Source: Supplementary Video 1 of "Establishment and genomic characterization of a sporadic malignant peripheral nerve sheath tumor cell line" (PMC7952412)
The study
The authors derived a cell line, 2XSB, from a malignant peripheral nerve sheath tumor (a Schwann cell-lineage cancer) of the right brachial nerve of a 57-year-old woman without neurofibromatosis type 1, and characterized its morphology, growth and genome.

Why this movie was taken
It is part of the basic description of how the line grows in culture. Living 2XSB cells were filmed with a 20x objective in a temperature-, humidity- and gas-controlled chamber; no drug treatment is mentioned. It is a single panel overlaying two channels: the grey transmitted-light image shows overall cell shape, and the orange signal is taken to be the fluorescent nuclear label (the dye is not named). The methods give one image every 7 min for 24 h, but the file has 171 frames, which at that interval would cover only about 20 h, so the exact span is unsure. The first and last frames show no clock or scale bar.

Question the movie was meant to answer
How do individual 2XSB cells and their nuclei look, move and behave over time, including at cell division?

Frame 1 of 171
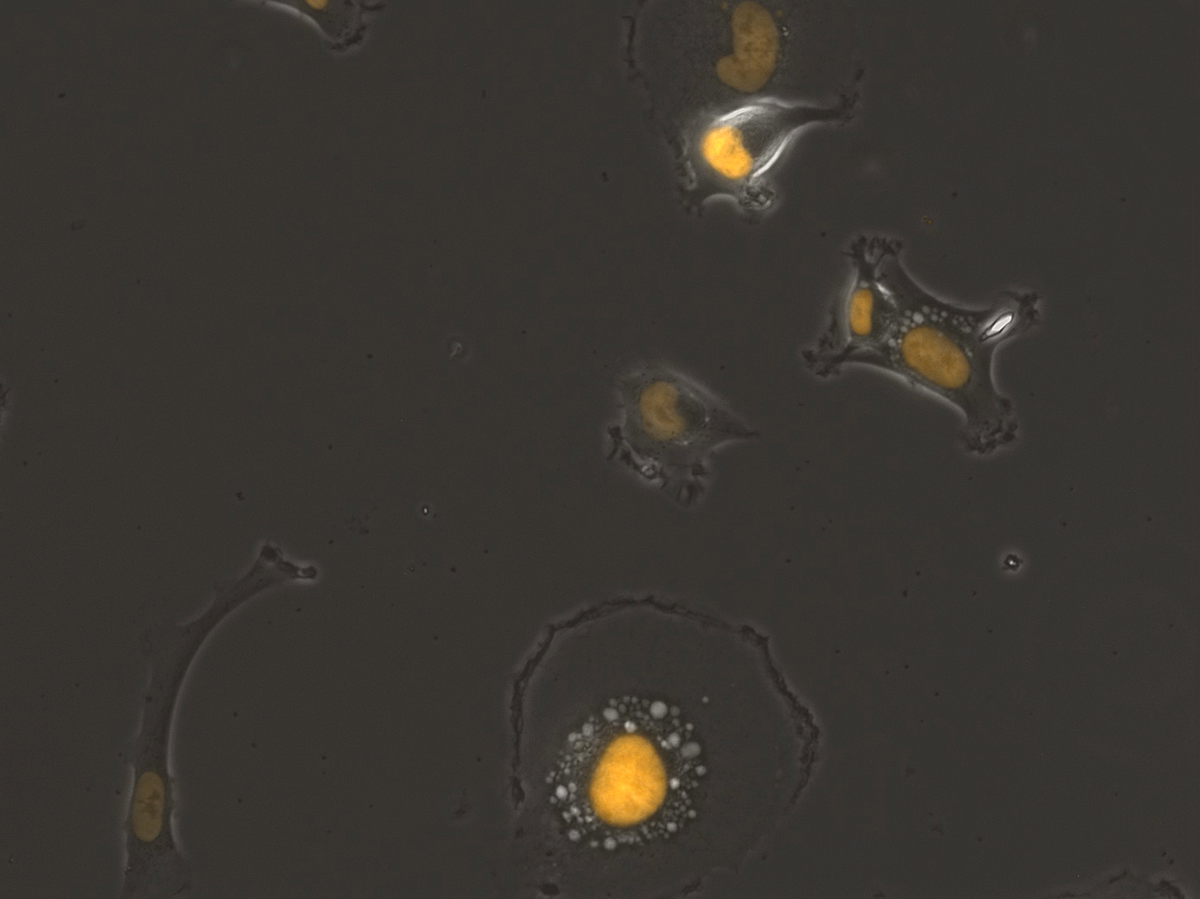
These are 2XSB cells, a cancer line of Schwann cell lineage, growing sparsely enough that each can spread and crawl with little contact from neighbours. Crawling cells generally push out thin, actin-driven lamellae, grip the substrate through integrin adhesions and pull the rear forward with myosin. To divide, they usually round up, condense their chromosomes and split them on a spindle. The movie follows both behaviours in untreated cells, with the nuclear label tracking each nucleus.

At the start the population is strikingly mixed. One slender cell extends a long process with a small expanded tip, recalling the spindle shape of Schwann cells. A giant cell has instead spread a thin lamella with a dark, ruffled rim around a very large nucleus, which is ringed by round vesicles, probably lipid droplets or vacuoles. A multipolar body holds two nuclei of unequal size, so it is either one binucleate cell or two overlapping cells. Several nuclei are indented, perhaps around the centrosome and Golgi. The thicker, phase-bright cell has a compact, strongly labelled nucleus, but label intensity could reflect DNA content, compaction or dye uptake. No condensed chromosomes are evident, so the visible nuclei appear to be in interphase; direction of movement cannot yet be judged.

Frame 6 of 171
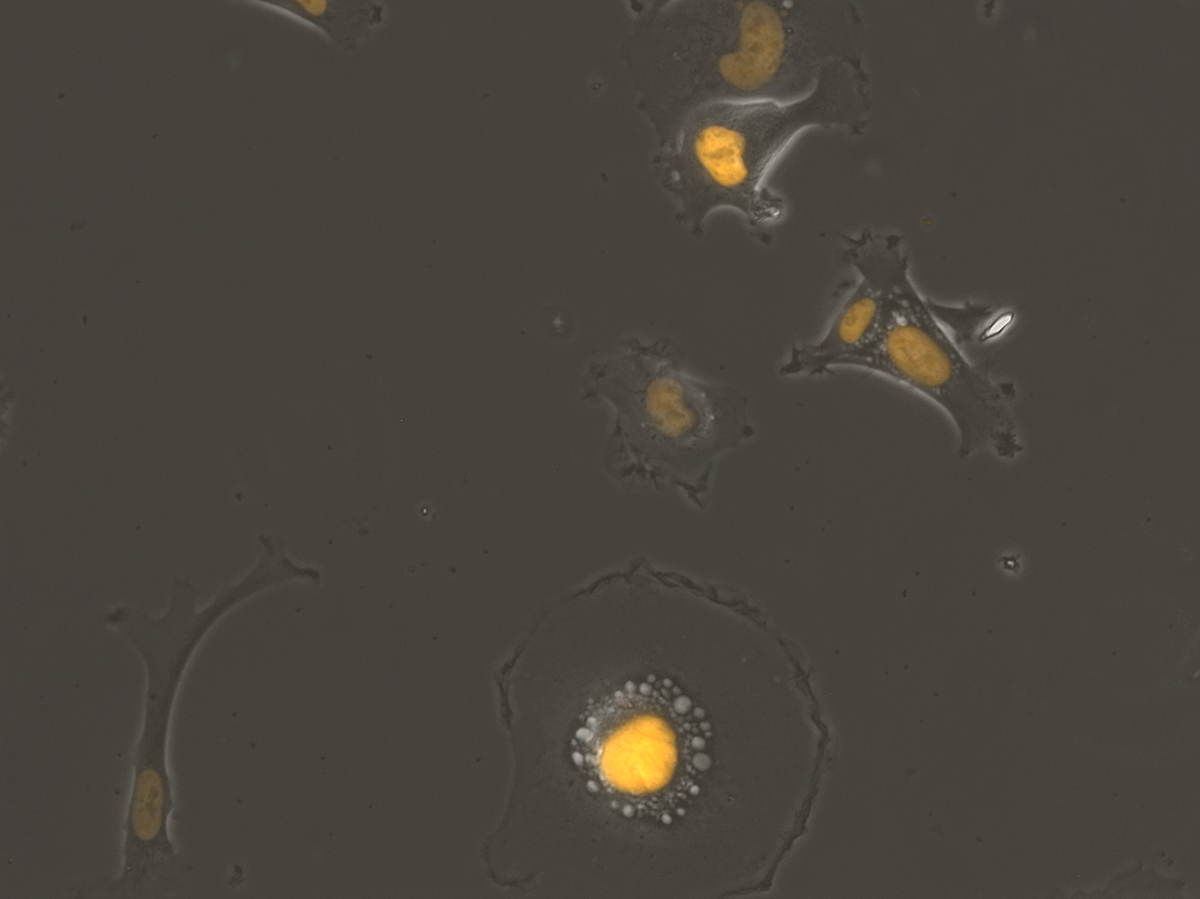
The cells are now crawling and reshaping, each with its own degree of polarity, over about 35 minutes if the 7-minute interval holds. The giant cell advances as a unit: its broad lamella moves toward the small neighbour ahead, and the nucleus and vesicle ring follow. Its rim ruffles come and go in patches, probably local bursts of actin assembly where the edge lifts and folds back.

The slender cell instead keeps its nucleus in place while a second branch grows from its process, giving it two competing fronts. The small central cell pulls in its pointed end, then protrudes there and spreads all round with little net nuclear movement, so it has no stable front yet.

The phase-bright cell flattens, yet its nucleus stays strongly labelled, so cell thickness alone is unlikely to explain that signal. The two paired nuclei shift closer. No continuous boundary is resolved between them, but short phase-bright edges flank the smaller one, so two overlapping cells remain as possible as one binucleate cell. No cell enters mitosis.

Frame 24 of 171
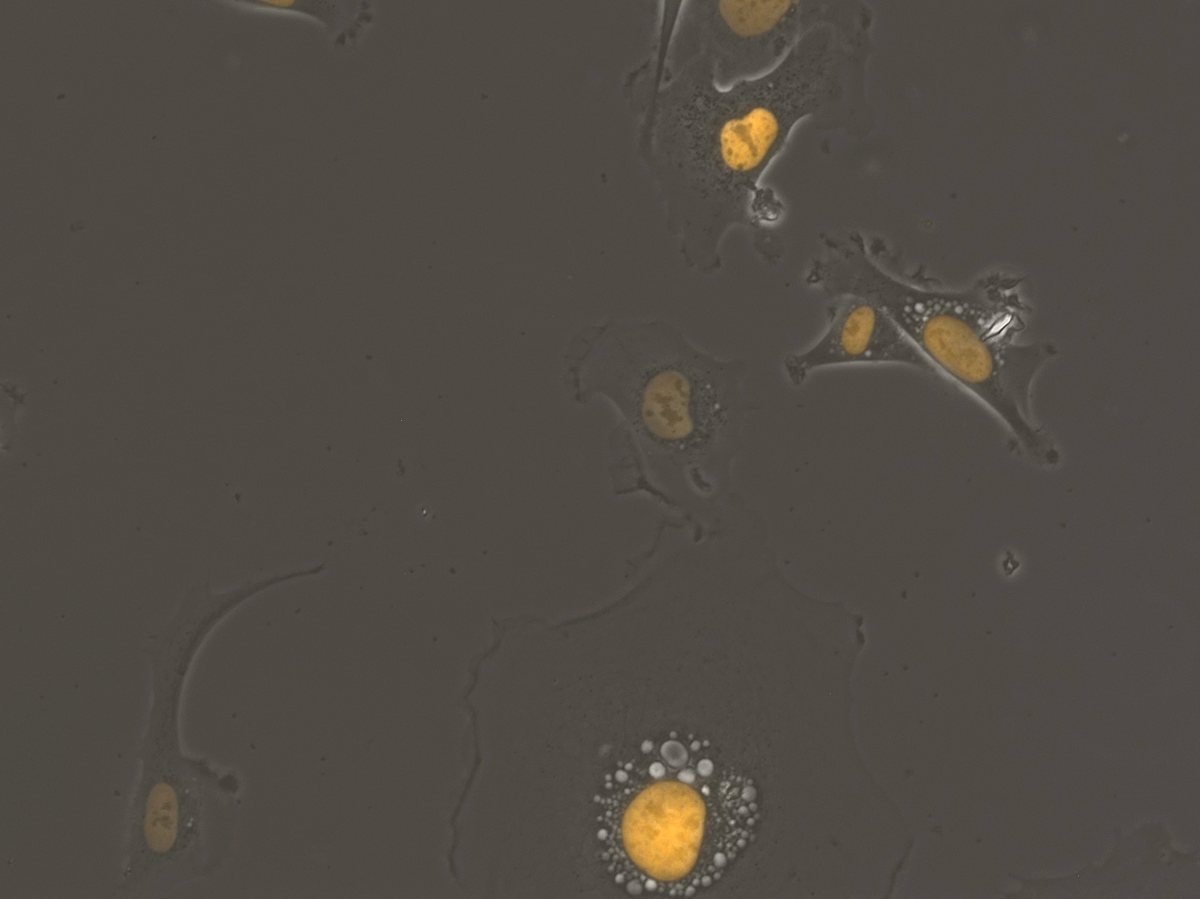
The giant cell has stopped travelling as a unit: over about two hours (at 7 minutes per frame) its lamella spreads forward and thins while its nucleus backs away from the neighbour. This retreat starts before the two cells visibly touch, so contact alone cannot explain it; shifting actomyosin tension or protrusion at the far side is more likely. The ruffles fade as the edge flattens. After contact, the margin beside the touching point draws back, leaving a peak toward the small cell, probably held by adhesion to it or to the substrate.

A sharp boundary now runs between the paired nuclei, which have moved apart, so these are most likely two closely apposed cells, the long processes away from the small cell belonging to the larger one.

The slender cell loses one of its rival branches, keeps the other as a thin process and protrudes anew beside its nucleus. The brightly labelled nucleus remains deeply notched although its cell is now flat. No cell divides.

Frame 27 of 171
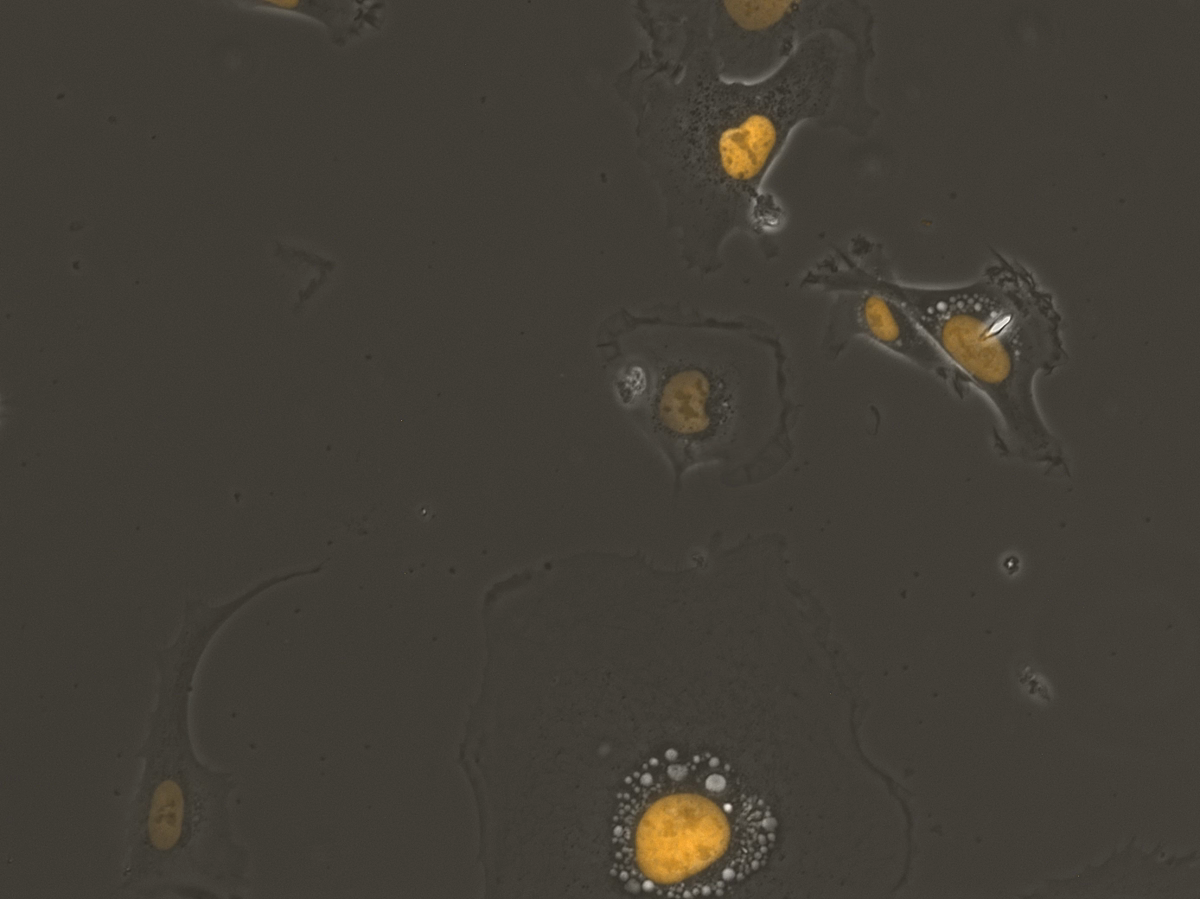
The small cell repolarises away from the giant cell over about 21 minutes (at 7 minutes per frame). It builds a ruffling lamella on the side toward the paired cells while its attachment to the giant's margin narrows, then lets go and recoils into a short point. Its nucleus shifts only slightly that way. New traction at the front probably loaded the rear until its adhesions failed, although local adhesion turnover could also release it.

The giant cell refills both flanks of its contact peak before the small cell lets go, so the earlier drawing back was temporary. It also spreads sideways, and its nucleus drifts toward that side.

The smaller paired cell loses its outstretched process within about one frame, just after the small cell's new lamella came close to its tip. Contact-triggered retraction is possible, but touching is not resolved. Its nucleus narrows, tilts and moves toward its partner, probably pulled by released tension, while the partner's free edge ruffles outward. No cell enters mitosis.

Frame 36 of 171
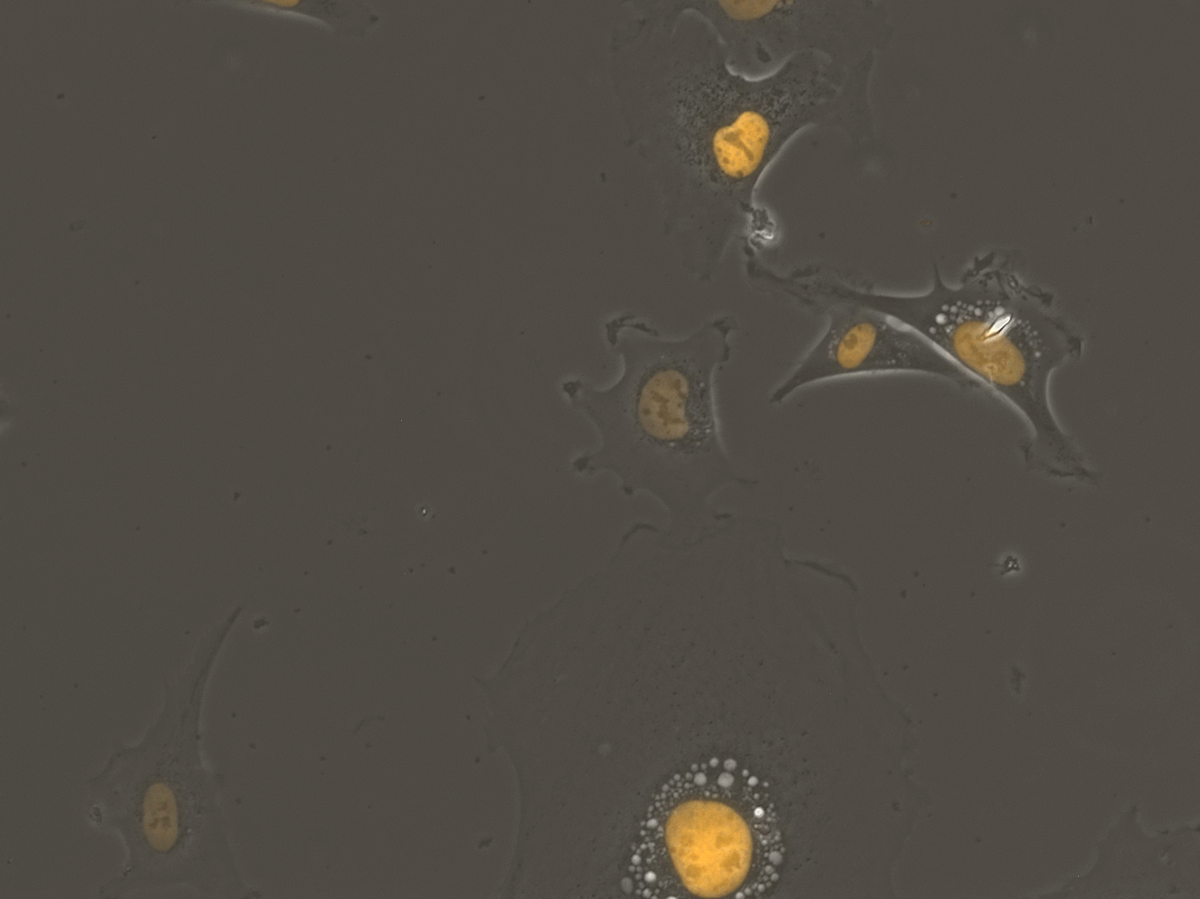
The small cell is still changing its front rather than migrating steadily. Within about 14 minutes (at 7 minutes per frame) its ruffling edge swings back toward the giant cell, so the escape I described was only temporary. It touches the giant's peak again, narrows to a stalk and lets go.

Meanwhile the smaller paired cell regrows a process toward it. The small cell then withdraws that flank, ruffles on the opposite side and shifts its nucleus that way. Contact inhibition of locomotion is plausible, though the touch is not clearly resolved. It ends scalloped, with points probably held by adhesions while actomyosin pulls in the edges between them.

The larger partner extends a long process that meets, or nearly meets, the rear of the notched-nucleus cell. The slender cell steadily shortens its process and spreads lamella around its nucleus, shifting protrusion to its base. The giant's nucleus turns and drifts with its vesicles as its front tapers. No cell divides.

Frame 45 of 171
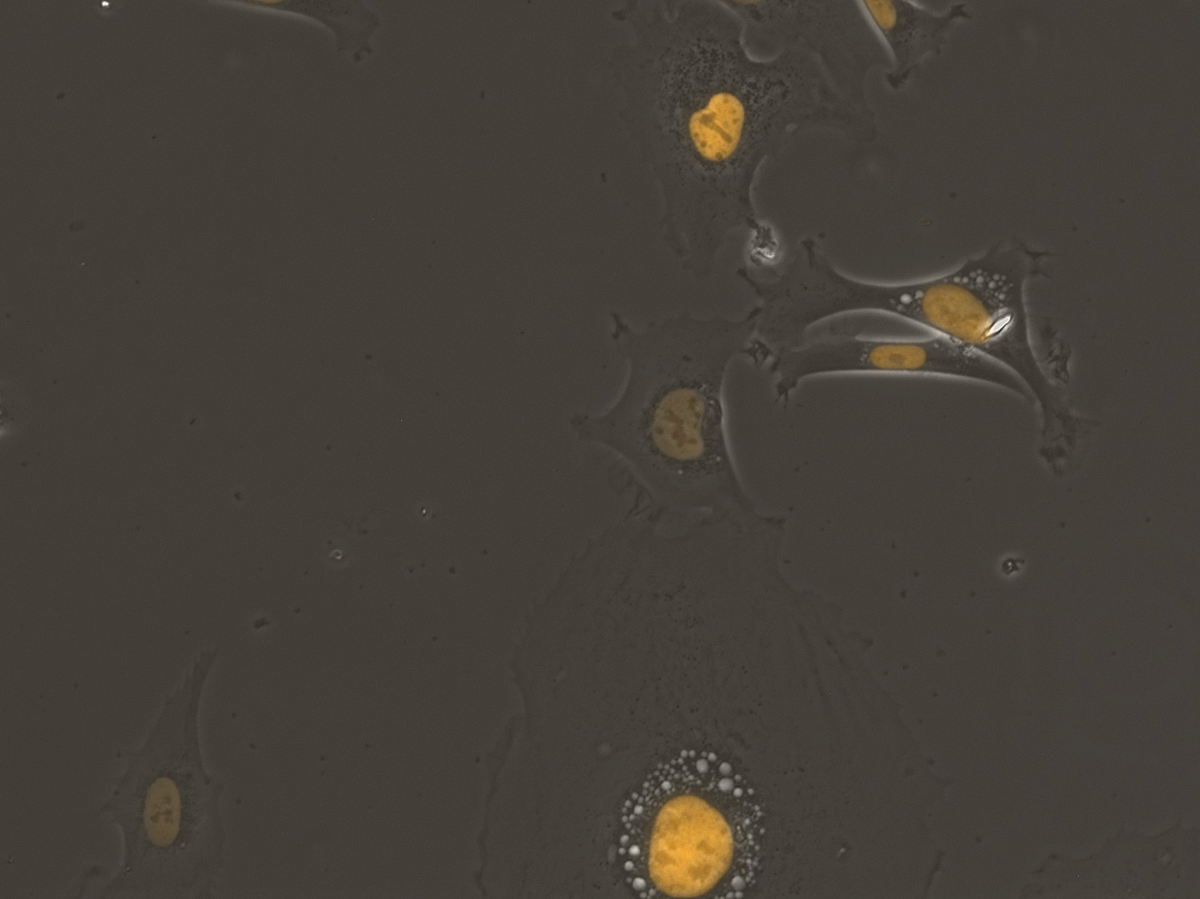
The smaller paired cell loses its outstretched process again within one frame, and its nucleus swings crosswise against its partner. A visible gap separated the tip from the small central cell just beforehand. That weakens my contact-triggered explanation, though a brief touch between frames remains possible; adhesion failure under contractile load fits as well.

The cell then respreads toward the central cell behind a ruffling front, while a lens-shaped gap opens between the partners. This confirms two cells, still apposed at one end. As its body is drawn into a straight-sided band, its nucleus elongates along the same axis, probably squeezed by lateral actomyosin tension.

The central cell answers with a brief burst of ruffling on its facing flank, then reaches or nearly reaches the pair at one corner. The ruffles give way to a smooth, concave edge, suggesting tension between that corner and its attachment near the giant cell.

The giant's lamella narrows further and shows radial striations, perhaps stress fibres or membrane folds. The slender cell keeps shortening its process. No cell divides.

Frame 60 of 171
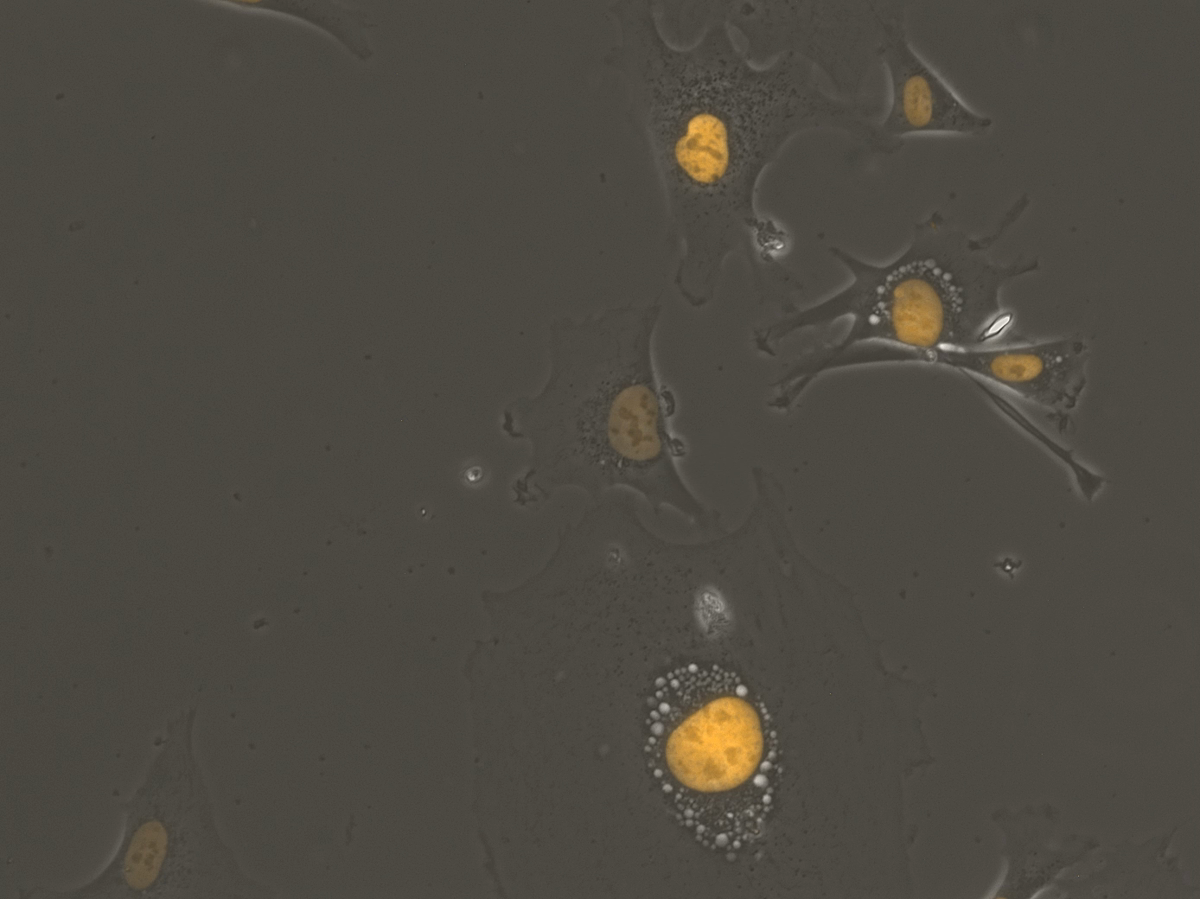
The giant cell now moves its bulk forward beneath a front that barely advances. Over roughly 105 minutes (at 7 minutes per frame) its nucleus travels steadily toward the central cell, reversing its earlier retreat. Vesicles collect behind it, as if the nucleus were pulled or pushed ahead of the surrounding organelles, probably by actomyosin or by microtubule motors.

The smaller paired cell reverses polarity: its nucleus slides past its partner and a ruffling front forms beyond it, while the former front thins into a tail. In doing so its body crosses an arm of the larger partner. That arm starts broad and rooted in the larger cell, then thins to a stalk with a broad tip that emerges from the far side of the smaller cell, so its root is hidden. The larger partner's nucleus turns upright and drifts the opposite way.

The central cell parts from the pair and ruffles on its far side, and its nucleus follows. This fits contact inhibition, though tension-driven release remains possible. The slender cell's nucleus finally moves, away from its old process. A compact cell at the field edge moves further in, trailing a long process that later shortens. No cell divides.

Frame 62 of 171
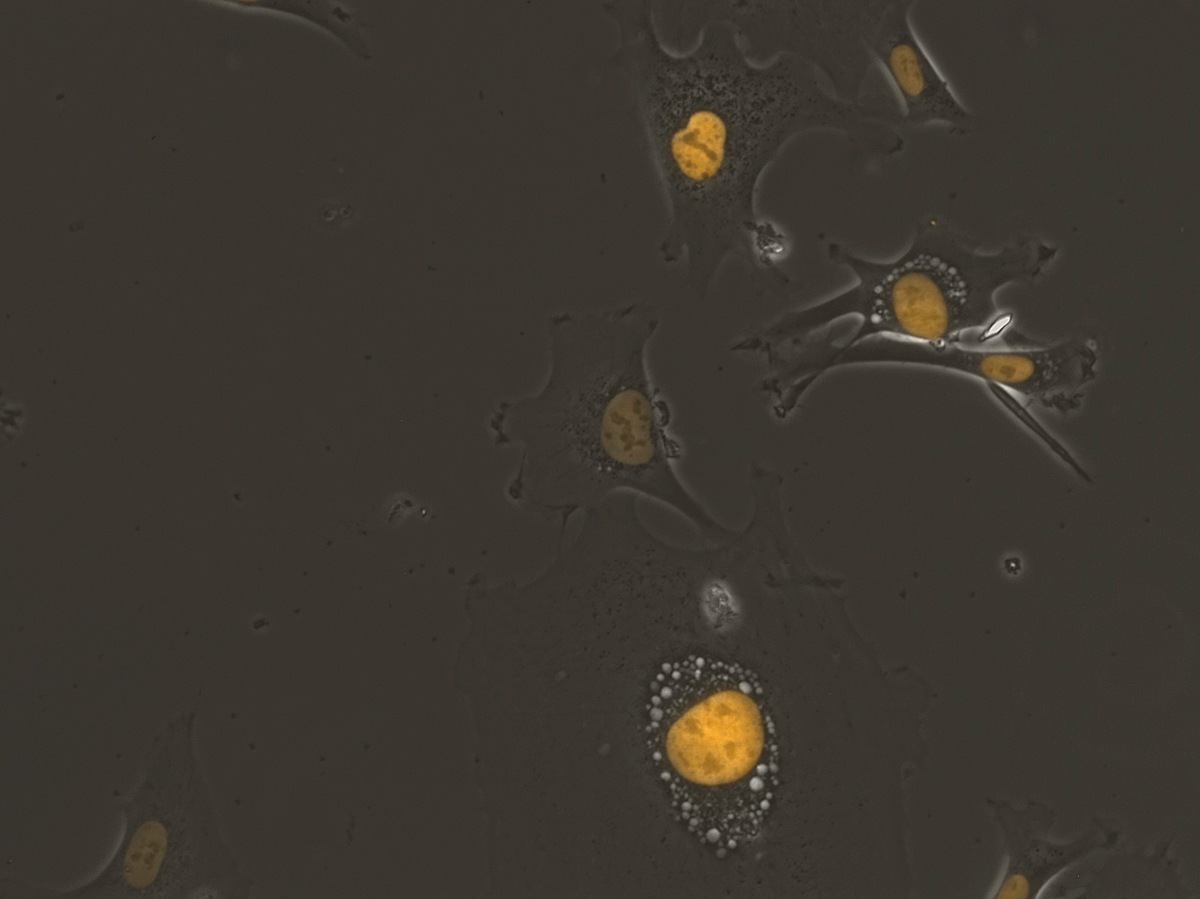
The smaller paired cell shows how unsettled its new polarity is. Over about 14 minutes (at 7 minutes per frame) its front still ruffles, but its nucleus slips slightly back toward the tail, so protrusion there is not yet carrying the cell body forward. The stalk that emerges beneath it is most likely still the larger partner's arm, since that arm was rooted in the larger cell before the smaller one slid across it. Its tip stays in place while the broad foot collapses to a point. The foot has probably lost lamellar actin but kept an adhesion, leaving a tether rather than a second front.

The larger partner fills the gap between its two thin prongs with lamella that gathers into one ruffled lobe, and its nucleus tilts. Membrane also spreads between its and its neighbour's processes on the opposite side.

The central cell creeps away from the pair, stretching a tail toward the giant's peak. The giant's nucleus keeps advancing. The compact cell beside the notched-nucleus cell narrows as its nucleus moves quickly away. No cell divides.

